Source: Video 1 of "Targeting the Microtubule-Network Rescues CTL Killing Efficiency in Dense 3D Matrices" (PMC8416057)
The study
The authors embed primary human cytotoxic T lymphocytes (CTLs; CD8+ T cells from healthy donors' blood, activated with anti-CD3/CD28 beads) in 3D bovine collagen I gels of 2, 4 or 5 mg/ml, and examine their migration, nuclear shape and killing of tumour cells, including under cytoskeletal inhibitors.

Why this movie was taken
It is one of three matching movies, one per collagen concentration; this one is taken to be 2 mg/ml, the lowest. The match rests on file order, since no concentration is printed in the frames. No inhibitor or target cells are mentioned for it. Green is Histone 2B-GFP, marking CTL nuclei; collagen is not shown. It is a single 3D light-sheet view (20× objective, 1 µm z-steps, 37°C) inside a drawn box. Thin lines are Imaris spot tracks of nuclei, coloured by time from blue (early) to red (late); whole tracks are already drawn in the first frame. Frames are 30 s apart for 30 min; clock at lower right. Scale bar 40 µm.

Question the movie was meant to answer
How do CTLs move through collagen of this concentration, in displacement, speed and directional persistence?

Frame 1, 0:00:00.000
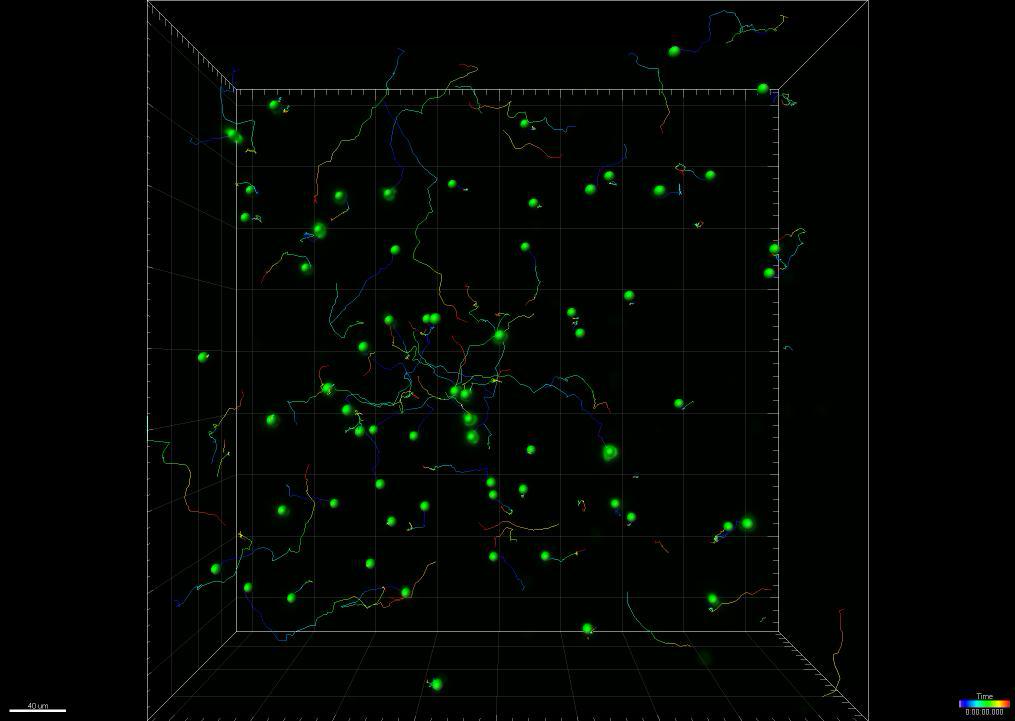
These are activated human cytotoxic T lymphocytes dispersed in a collagen I gel, by its legend the loosest of the three. Each cell is seen only through its nucleus, drawn as a uniform tracking sphere over the hazier H2B-GFP-labelled chromatin, so cell bodies, protrusions and fibres are invisible. In other work, T cells in such matrices move in an amoeboid way: a polarised cell changes shape to fit the pores, actin pushes a leading edge forward, actomyosin contraction brings up the rear, and weak, transient adhesion leaves little or no collagen digestion (PMC2276041). The nucleus, the stiffest and bulkiest part, limits passage where pores are narrow. The experiment asks how far, how fast and how straight these cells search a matrix of this density.

At time zero, more than sixty nuclei lie mostly apart, with a looser concentration near the middle. Their roundness comes largely from the tracking spheres, so it does not tell whether any nucleus is squeezed; only the surrounding fluorescence could show that. The pre-drawn tracks already forecast a mixed population: some cells will travel long, fairly persistent paths, the longest well over 100 µm, while others will stay within about a cell diameter, their tracks short and knotted. Several central tracks run close together, perhaps along shared fibres or low-resistance channels, though overlap in depth could also explain this. Tracks without a nucleus at their start probably belong to cells entering the volume or detected later.

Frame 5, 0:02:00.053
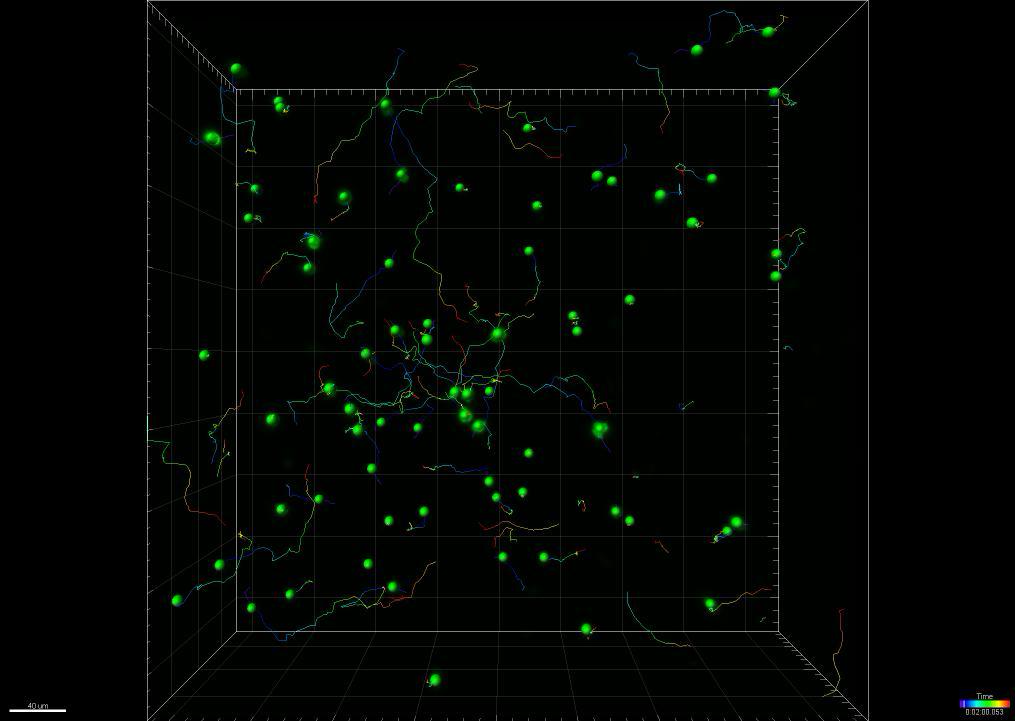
The CTLs are already dividing into movers and near-stationary cells. Over two minutes the fastest nuclei advance about 15–17 µm, roughly 8 µm/min in projection and well within the range reported for T cells in collagen, while many others shift only a few micrometres. Neighbours behave differently: of two touching nuclei near the centre, one moves away while the other hardly shifts, so matrix concentration alone does not set motility. Local pore geometry and each cell's polarity and contractility probably matter too. Fast cells advance in most 30 s steps without reversing, consistent with a stable front-to-rear axis.

One fast, large nucleus looks increasingly lobed, perhaps deforming through a gap, though blur or an overlapping cell could mimic this. New nuclei appear, several on pre-drawn tracks, supporting entry into the volume or later detection. One nearly still nucleus vanishes abruptly, more likely a depth exit or detection loss than death.

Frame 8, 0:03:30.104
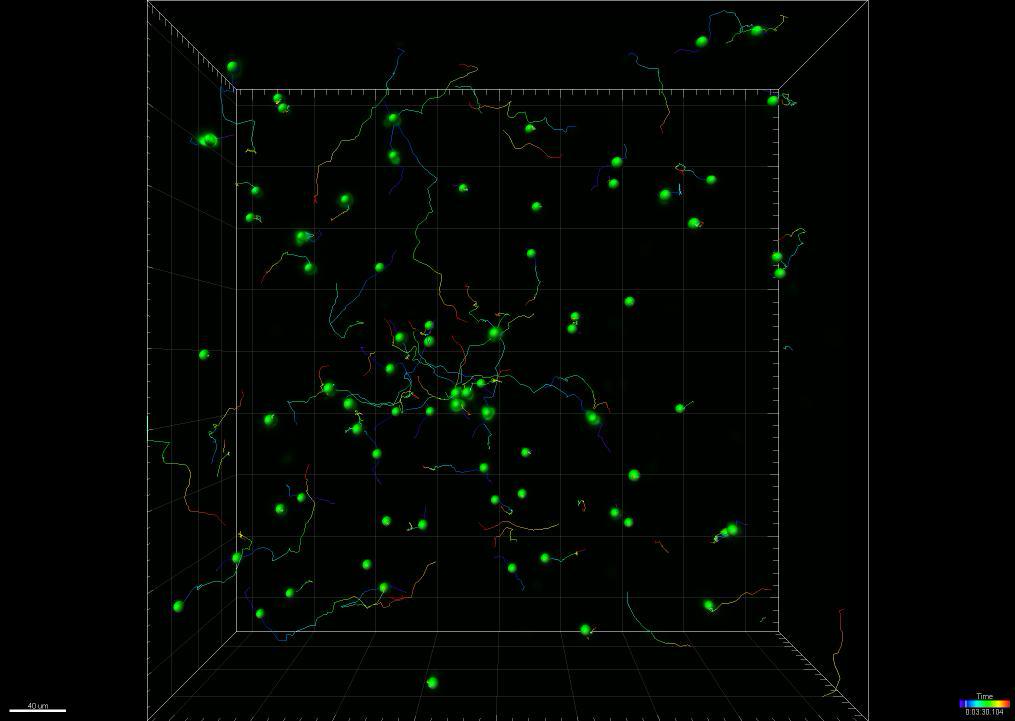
The mover and near-stationary groups persist, and the fastest CTL now exceeds the earlier estimate, its nucleus covering about 20 µm in 90 s (roughly 13 µm/min in projection). It and several others moving 12–17 µm advance without an obvious reversal, as expected if each keeps one actin-driven front and one contractile rear. Another mover passes close to a nearly still neighbour, apparently without stopping, so nearness alone does not halt or recruit cells, though their depths may differ.

The lobed nucleus moves about 10 µm and ends elongated along its path, which strengthens the case for squeezing through a gap. A central nucleus also lengthens and then looks rounder within about a minute, perhaps chromatin deforming and recoiling, though blur could contribute. Near the top, two nuclei approach each other along neighbouring tracks, compatible with a shared channel usable in both directions. The still nucleus that vanished earlier, right of centre, reappears in the same place at about 3:00, so its loss was a detection gap and not death or exit. One other nucleus appears on a pre-drawn track, again fitting entry or late detection.

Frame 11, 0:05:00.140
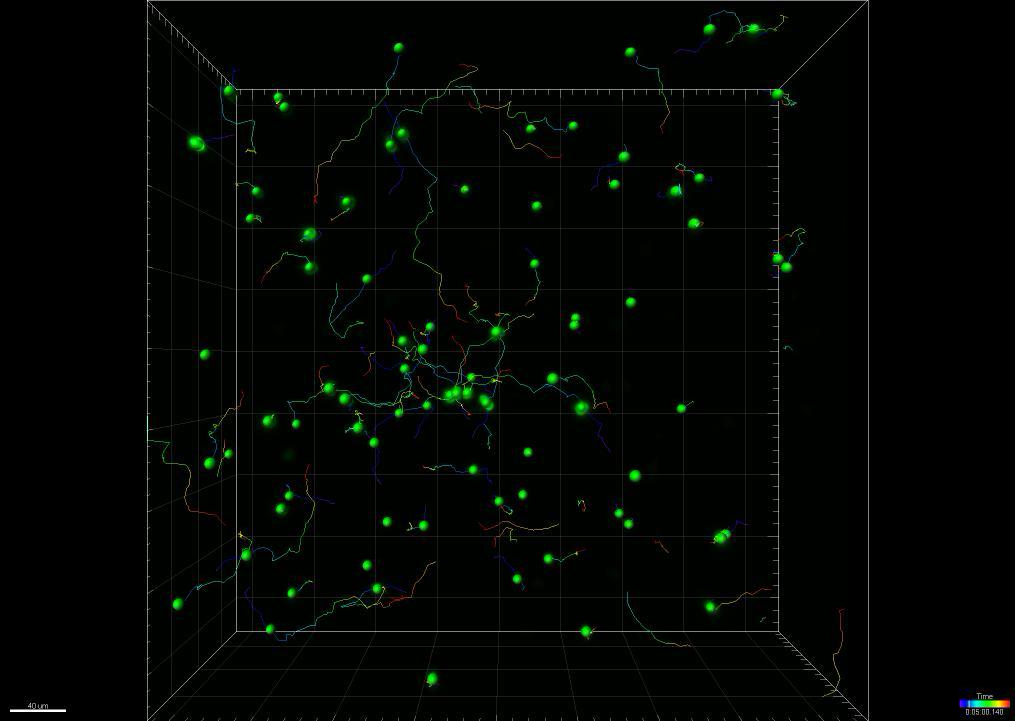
The faster CTLs now show bursts and pauses rather than one steady speed. One nucleus near the upper left advances about 17 µm in the first minute and barely moves in the next 30 s; another, above the centre, also slows after a 30 s surge. Neither visibly turns back, so each probably keeps its front-to-rear axis and pauses while the nucleus meets a narrow pore or the front loses traction. Movement in depth could hide part of a step.

The two upper CTLs keep converging, from roughly 27 to 12 µm apart, and neither has turned away. That fits a shared low-resistance path, but the nuclei have not yet passed each other. One central nucleus becomes two-lobed, consistent with constriction, although two overlapping nuclei would look alike. The previously lobed nucleus moves another 9 µm and stays irregular, so its shape has not impeded it much.

About seven more nuclei appear on pre-drawn tracks, some abruptly, again fitting entry in depth or late detection.

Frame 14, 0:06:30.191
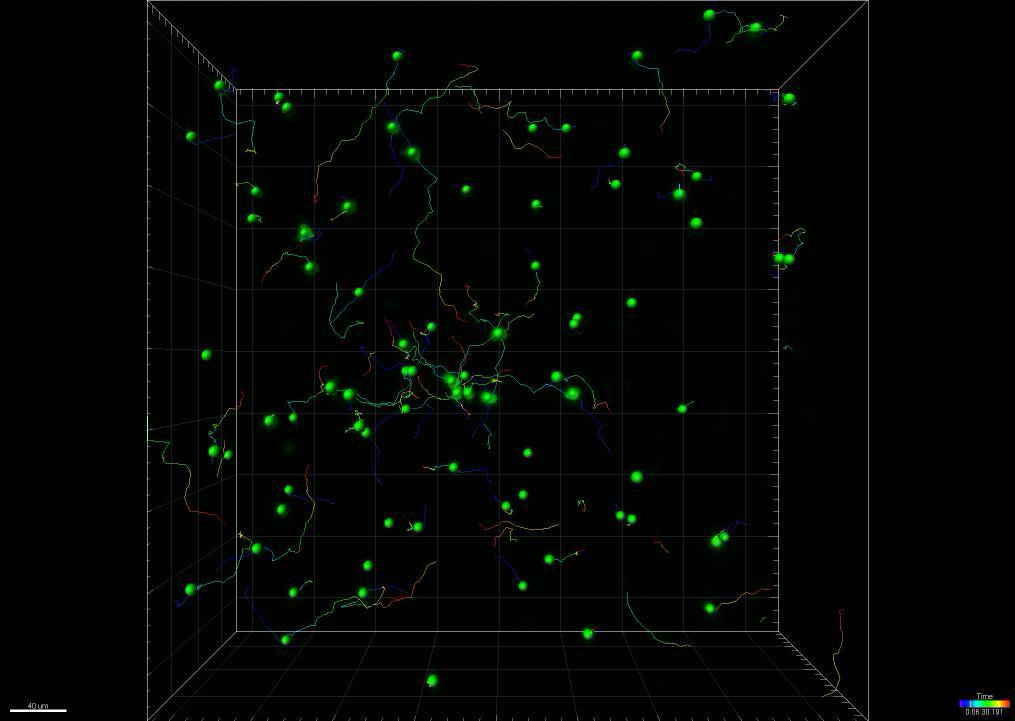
The CTLs keep moving intermittently, and a pause need not end a run. One cell above and left of the centre stays nearly still for a minute, then advances about 8 µm in 30 s along its earlier heading, as if its polarity survived the stall.

The two upper CTLs have now passed side by side, about 12 µm apart in projection, and keep their opposite headings. That weakens the single shared channel idea: they probably use adjacent paths or different depths. Near the centre, another cell travels about 17 µm but slows as it reaches a nearly still neighbour, perhaps through contact or a shared obstacle.

One paired central profile separates into two nuclei, so it was overlapping cells, a caution for other lobed shapes. The large lobed mover still advances about 12 µm, briefly elongating along its path. A nearly still nucleus right of centre disappears and returns in place within a minute, so some losses are detection dropouts rather than death.

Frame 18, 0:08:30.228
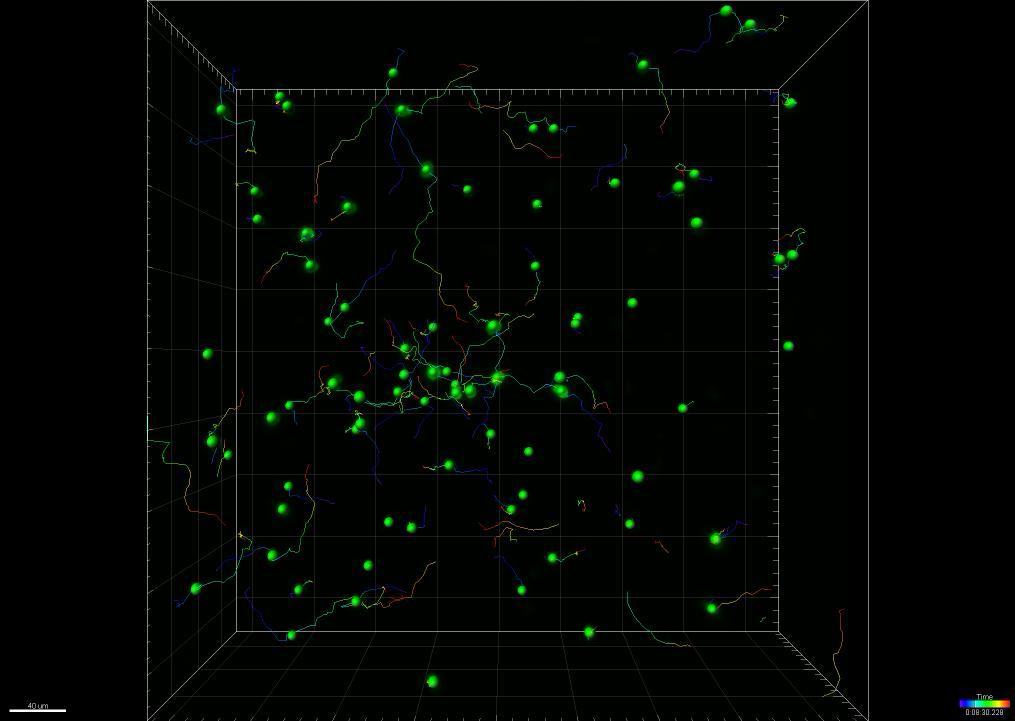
The fastest CTLs continue at about 8 µm/min in projection, and persistent cells also turn. After passing its neighbour, one of the two upper CTLs climbs on, then bends sharply onto a new heading, covering about 15 µm without retracing its path. Its front was probably redirected by fibre layout or by one protrusion outcompeting another. The other holds its course for about 16 µm.

Near the centre, a large and a small nucleus travel the same way, about 13 µm each, staying roughly 10 µm apart, while another CTL nearby moves about 14 µm the opposite way. That fits low-resistance paths usable in both directions and argues against a single attractant drawing all the cells, although depth could separate them. Two touching central nuclei also part: one leaves, the other barely moves, so contact does not hold them together.

One mover at upper right disappears at the end of its drawn track, probably leaving the volume; many others remain nearly still.

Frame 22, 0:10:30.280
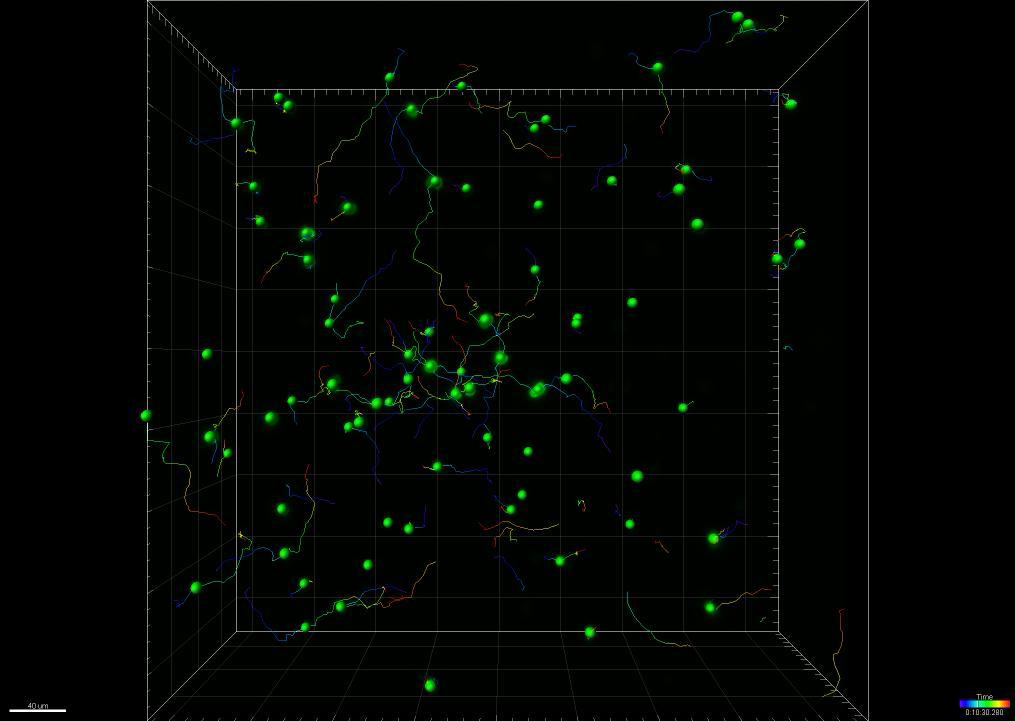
The CTLs continue to surge and pause, and two oppositely directed pairs now converge along nearly common routes. Left of the centre, one nucleus advances about 13 µm toward another moving about 10 µm, narrowing their gap from roughly 28 to 9 µm. At lower left, another pair closes from about 52 to 29 µm. This again fits low-resistance paths usable both ways, but only a meeting at matching depth would show a shared path.

Right of the centre, two close nuclei part. The larger covers about 16 µm, fastest in the last 30 s, when it looks elongated and lobed along its path, probably as contraction drives it through a gap, though overlapping nuclei could look similar. Another mover turns away beside a nearly still neighbour, perhaps after contact or on meeting an obstacle.

Several nuclei disappear, one at its track's end, more consistent with exit or lost detection than death; many others barely move.

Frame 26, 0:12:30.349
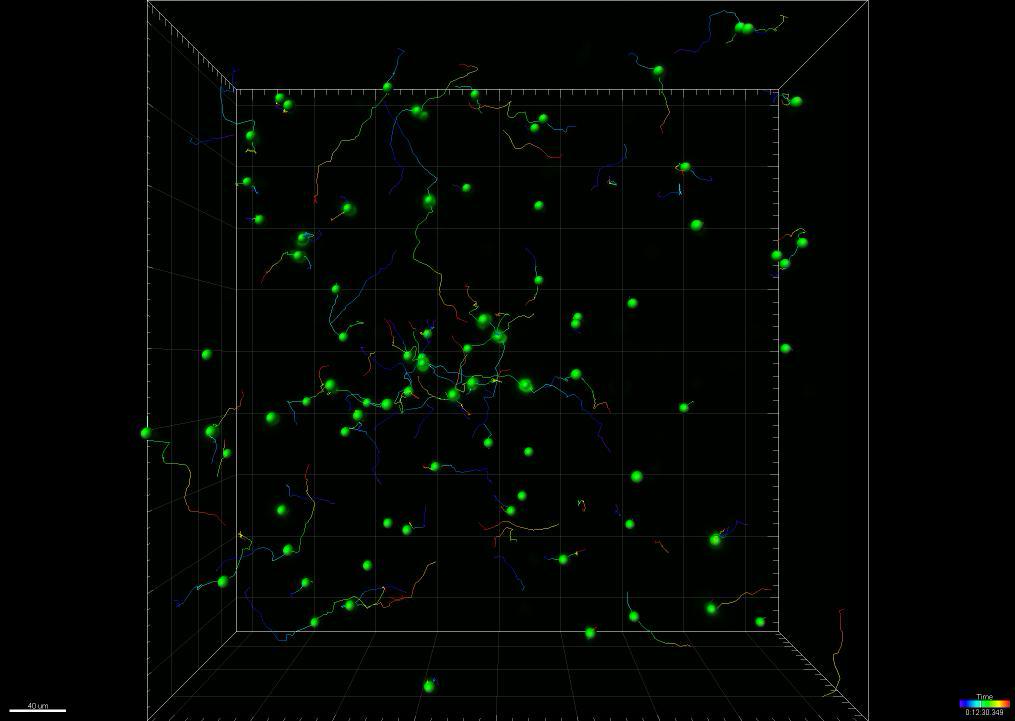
The CTLs are using turns as well as pauses to change course. Several fast cells cover about 13–17 µm in two minutes, and one at far lower left speeds up from a near-stall to about 8 µm per 30 s, covering about 20 µm. Others bend sharply: one at upper left slows, then swings almost at right angles and moves about 10 µm in 30 s, probably as a new actin-rich front takes over or the pore layout redirects it.

The two converging pairs end differently. Left of the centre, the nuclei overlap for about a minute and then separate on the far sides: the one drawn larger keeps its heading while the smaller one emerges behind it, so they passed and did not turn back. Their sizes differ by about 1.4-fold, as expected if one lies much nearer the viewer, so they probably crossed at different depths and not in one shared path. At lower left, the oncoming CTL reverses and retreats about 7 µm, so that pair never meets, weakening the idea of a freely two-way path there.

The large nucleus right of centre rounds up within 30 s while still advancing, consistent with release from a constriction. Several nuclei appear and two vanish at track ends, again fitting entry, exit or detection limits. Many others still hardly move.

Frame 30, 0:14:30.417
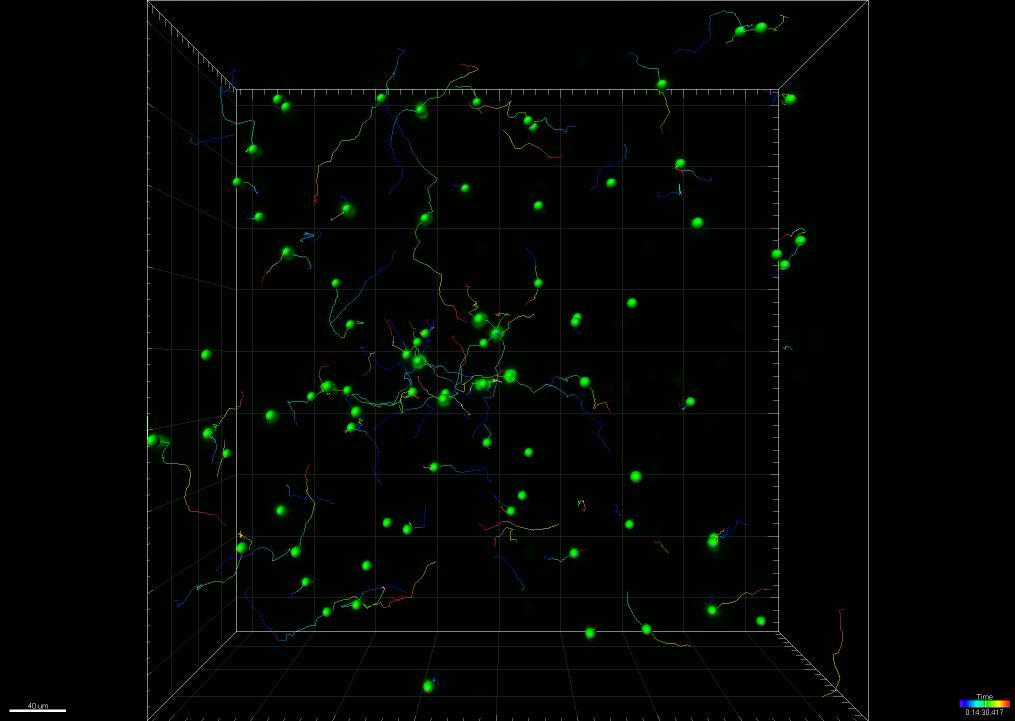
The CTLs alternate slow advance with brief surges. At far lower left, the cell that had just sped up advances about 9 µm in a minute, jumps about 16 µm in 30 s along its drawn track, then slows to about 5 µm. Its front was probably already committed, with contraction pulling the nucleus forward once a narrow pore gave way, though easier terrain could also explain the burst. Left of centre, the smaller nucleus of the pair that passed gathers speed more gradually, from about 3 to 8 µm per 30 s. Along the lower edge, the nucleus left behind when its counterpart reversed keeps its heading for about 12 µm, so both now travel the same way about 20 µm apart.

The large nucleus right of centre, still rounded, keeps heading inward for about 13 µm. It now nears a nucleus that has just started toward it and looks elongated, through either deformation or overlap. A lobed central profile resolves into two nuclei about 13 µm apart, repeating the overlap caution.

One mover at lower right drops out for a single time point and reappears farther along its path, a detection gap rather than death. At upper left, another nucleus shrinks before vanishing, as expected if it leaves in depth. Many cells remain nearly still.

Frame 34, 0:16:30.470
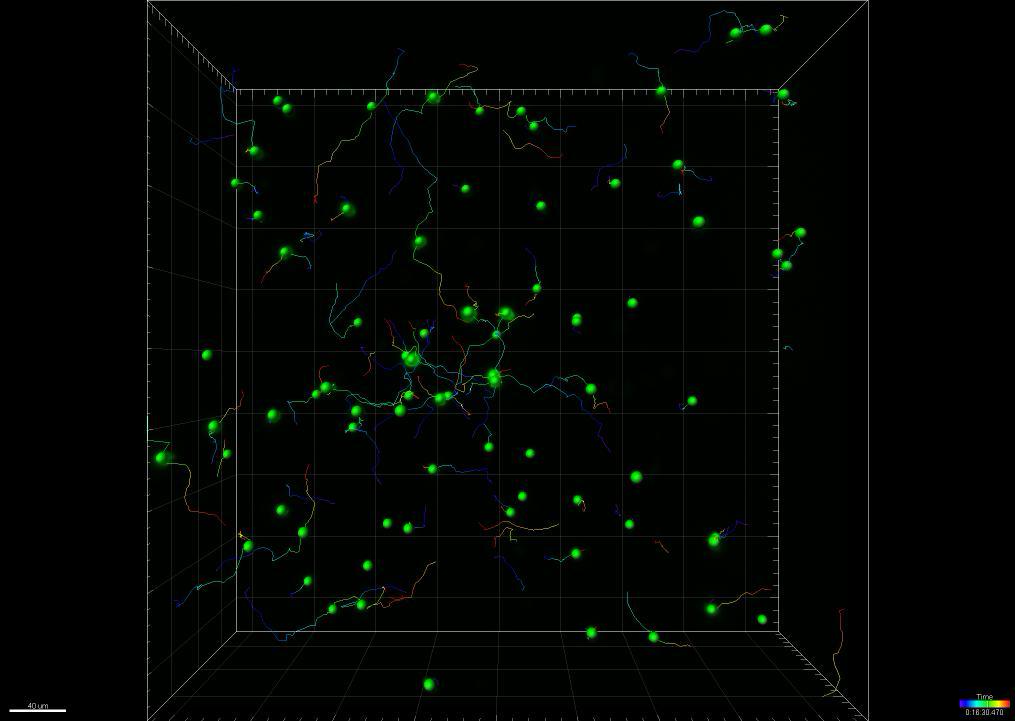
The CTLs still pair and part without gathering into a stable group. The large nucleus right of centre keeps approaching its counterpart, closing about 20 µm until the two overlap. They may be touching or passing at different depths; the next moves should show which.

Just above, two nuclei separate from about 16 to 27 µm. As the larger leaves, a smaller one moves about 11 µm into roughly the place it vacated, compatible with one cell following another through the same opened or low-resistance path, although this is only a projection.

Speed and direction remain changeable. The strongest surge is at far left, where one CTL advances about 11 µm in 30 s, turns back sharply within the next step, and almost stops. Its fluorescence extends ahead of it just before the surge, as if the nucleus were drawn into a gap, but it stays on the same side after the turn, so part of it is probably blur in depth seen obliquely. The CTL on the long central track covers about 17 µm without turning, while one at lower left nearly stalls, then makes most of a 15 µm advance. One central profile resolves into two nuclei within a minute, more likely overlap than division. Losses and a new nucleus on a drawn track fit detection limits; many cells barely move.

